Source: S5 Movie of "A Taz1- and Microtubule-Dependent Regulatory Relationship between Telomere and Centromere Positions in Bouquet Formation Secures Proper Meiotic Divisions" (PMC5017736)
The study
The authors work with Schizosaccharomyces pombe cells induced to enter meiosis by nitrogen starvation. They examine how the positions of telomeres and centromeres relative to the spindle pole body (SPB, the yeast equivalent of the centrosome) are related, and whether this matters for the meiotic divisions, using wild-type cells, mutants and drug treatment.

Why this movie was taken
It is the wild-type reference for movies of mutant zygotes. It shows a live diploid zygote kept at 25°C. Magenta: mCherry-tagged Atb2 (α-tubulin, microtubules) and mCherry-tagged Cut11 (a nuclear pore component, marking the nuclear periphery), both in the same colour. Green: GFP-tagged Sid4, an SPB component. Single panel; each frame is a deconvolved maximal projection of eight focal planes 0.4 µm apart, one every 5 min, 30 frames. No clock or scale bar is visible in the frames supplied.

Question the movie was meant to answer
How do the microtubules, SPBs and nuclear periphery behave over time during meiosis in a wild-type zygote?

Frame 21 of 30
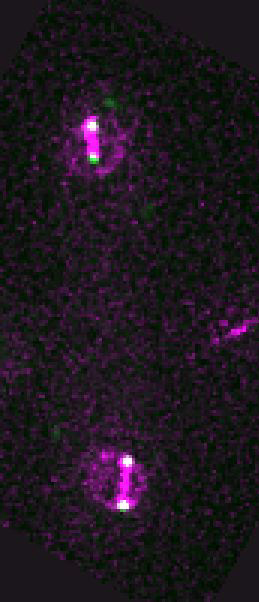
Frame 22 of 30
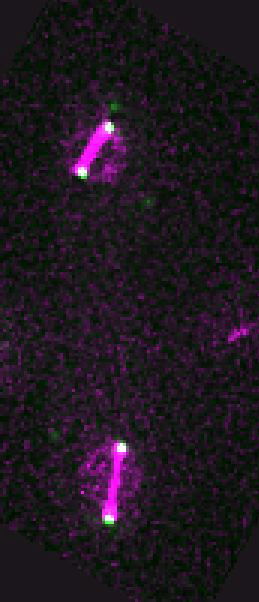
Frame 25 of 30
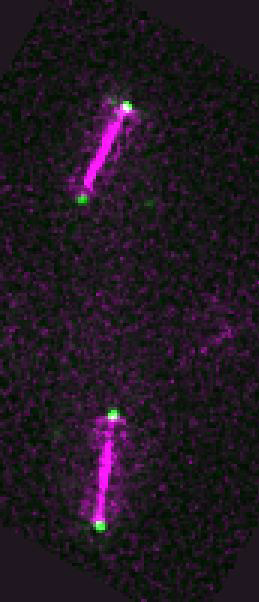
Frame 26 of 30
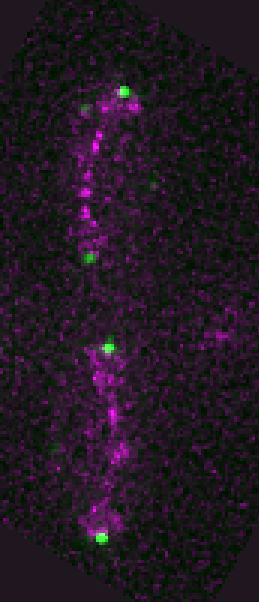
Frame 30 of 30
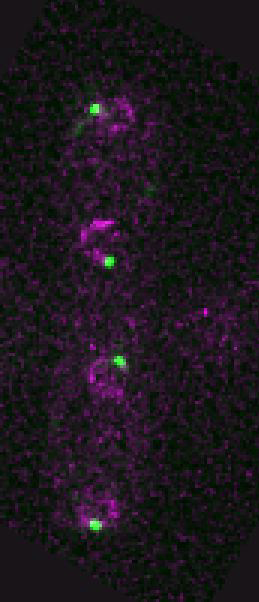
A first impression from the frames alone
Possible pore-bearing compartment left between sister nuclei after meiosis II, belonging to neither. Seen: when the meiosis II spindles break down, mCherry signal stays near the middle of both former bridges. In one pair it is a loose rounded or ring-like patch almost as wide as a daughter nucleus and set to one side of the pole-to-pole line; in the other it is two compact blobs. The patch is weaker by frame 28 and not clear afterwards. No comparable rounded body lies between the nuclei after meiosis I (frame 17). Established: in budding yeast meiosis II, nuclear pore proteins and damaged material are left in a nuclear compartment that spores do not inherit and that is later destroyed. Inference: the fission yeast zygote may also discard pores or envelope from the bridge in the second division. Against this, Atb2 shares the channel, so the patch could be collapsed midzone tubulin, and the signal is only a little above noise.

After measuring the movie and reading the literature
Brief leftover between yeast nuclei after meiosis II
In the one fission yeast zygote filmed, when the two second-division spindles fell apart, red-tagged material stayed near the middle between both pairs of new nuclei for one or two frames (about 5-10 minutes) and then vanished; it is most likely remains of the spindle middle and nuclear bridge, and the film cannot show whether it is a separate discarded compartment.

What cannot be done comes first. Tubulin and the pore protein Cut11 share one colour, so this movie cannot say whether the leftover contains pores, and it has no membrane or spore-boundary marker. Repetition is also untestable: the two other movies with these markers (0 informative of 2) show mutants without normal meiosis II bridges.

What is seen: in one zygote, both meiosis II spindles are thin but still pole to pole in frame 26. In frame 27 the spindles are gone and red signal remains near the middle in 2 of 2 pairs, about 38,000-39,000 units above cytoplasm, against a maximum of 13,163 at 41 other in-cell positions and 46,000-72,000 for nuclei. In frame 28 only the lower patch (1 of 2) is clear, and by frame 29 neither is. That is about 5-10 minutes at 5-minute sampling. So the observation holds for frames 27-28 and not for 26.

The ring shape is unresolved. The lower patch scores above empty cytoplasm in frames 27 and 28 and like some nuclei, which goes against my reading; but the two-blob upper patch scores higher still, so the score cannot tell a ring from spots.

After meiosis I, frame 17 shows faint lines and a largest disc of 26,376, about a quarter to a third of a nucleus. The contrast is real but rests on one frame.

Best reading, inferred at about 80%: a dissolving bridge midzone, of tubulin and perhaps bridge envelope. The lower patch continues a swelling at the same 0.54 of spindle length (1 of 2 pairs). In fission yeast mitosis, midzone pores are dismantled at this place and stage.

A discarded compartment like that of budding yeast gets about 10%. In its favour, the nuclei do not gain signal in frames 28-29, although late return in frame 30 is not excluded. Against it, the patch is short-lived and no marker shows a membrane.

The paper prints frame 27 as the 95-min panel of Fig 9A, with the signal visible and unlabelled; the passages read do not mention it. Nine searches found no report in fission yeast meiosis II, but key 2010 and 2020 papers were not read. What may be new is small: the sighting itself, in one zygote. Separate colours for tubulin and Cut11 would decide it.

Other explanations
1) Tubulin only (a subset of the best explanation): about 45%. For: upper beads-to-blobs, rapid loss. Against: width and off-axis position of the lower patch.
2) Discarded compartment like that of budding yeast: about 10%. For: right division and place, 2 of 2 pairs; lower patch size and ring score overlap with nuclei; nuclei do not gain signal as it fades (lower pair sum 152k, 149k, 151k; upper 114k, 112k, 111k in frames 27-29, when full return of 50k and 42k would be obvious). The upper sum does rise to 128k in frame 30 while the lower falls to 133k, so late or partial return is not excluded. Against: gone in 5-10 min, whereas the budding yeast compartment is eliminated later upon vacuolar lysis (PMC6711709); no membrane, nucleoplasmic or spore-boundary marker.
3) Bridge envelope or ER later reabsorbed: about 7%; untested.
4) Noise, deconvolution or projection artefact as to presence: about 3%. Against: about 6 SD in both pairs. Fine bead or ring texture may be noise. Focus loss is not a good account of the fading, as all four nuclei stay visible.

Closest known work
Nearest: PMC8129912 (opened), review: in S. pombe mitosis pores at the bridge midzone disassemble with local envelope breakdown. Same place and stage of division; differs in being mitosis.
PMC11148042 (opened): mitotic midregion pore dismantling followed with Nup60-mCherry, linked to spindle disassembly. Differs: mitosis.
PMC4735346 (opened): fission yeast anaphase II virtual envelope breakdown, envelope and pores maintained; no remnant in passages read.
PMC7712896 (opened): nuclear protein spreads in anaphase II, membrane-tethered protein stays at the rim; no remnant in passages read.
PMC6711709 (opened) and PMC7529410 (opened): budding yeast meiosis II compartment of excluded pores. Differs: species, persistence, separate markers.
Left as possibly new: only that a short-lived mid-bridge mCherry patch is visible after fission yeast meiosis II in one zygote. Nine searches found no report of it; the primary 2010 (Arai, Asakawa) and 2020 mitotic papers were not read.

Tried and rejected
Ring-shape score: three versions of the position search; ambiguous, and bright spots also score high. My first reading that the ring score was no better than background was too strong and is withdrawn. Cell-centre null (SD 2,239) replaced by the wide null (SD 6,921). Frame 26 as leftover: rejected, spindles still span. Return of signal to the nuclei: not seen in frames 28-29, unclear in 30. Controls S6, S7: uninformative; spindle breakdown there (S7 frames 12-17, S6 frames 21-26) leaves transient microtubule streaks or spots but in undivided nuclei. Brightness drift: frame medians 25-31, steady.

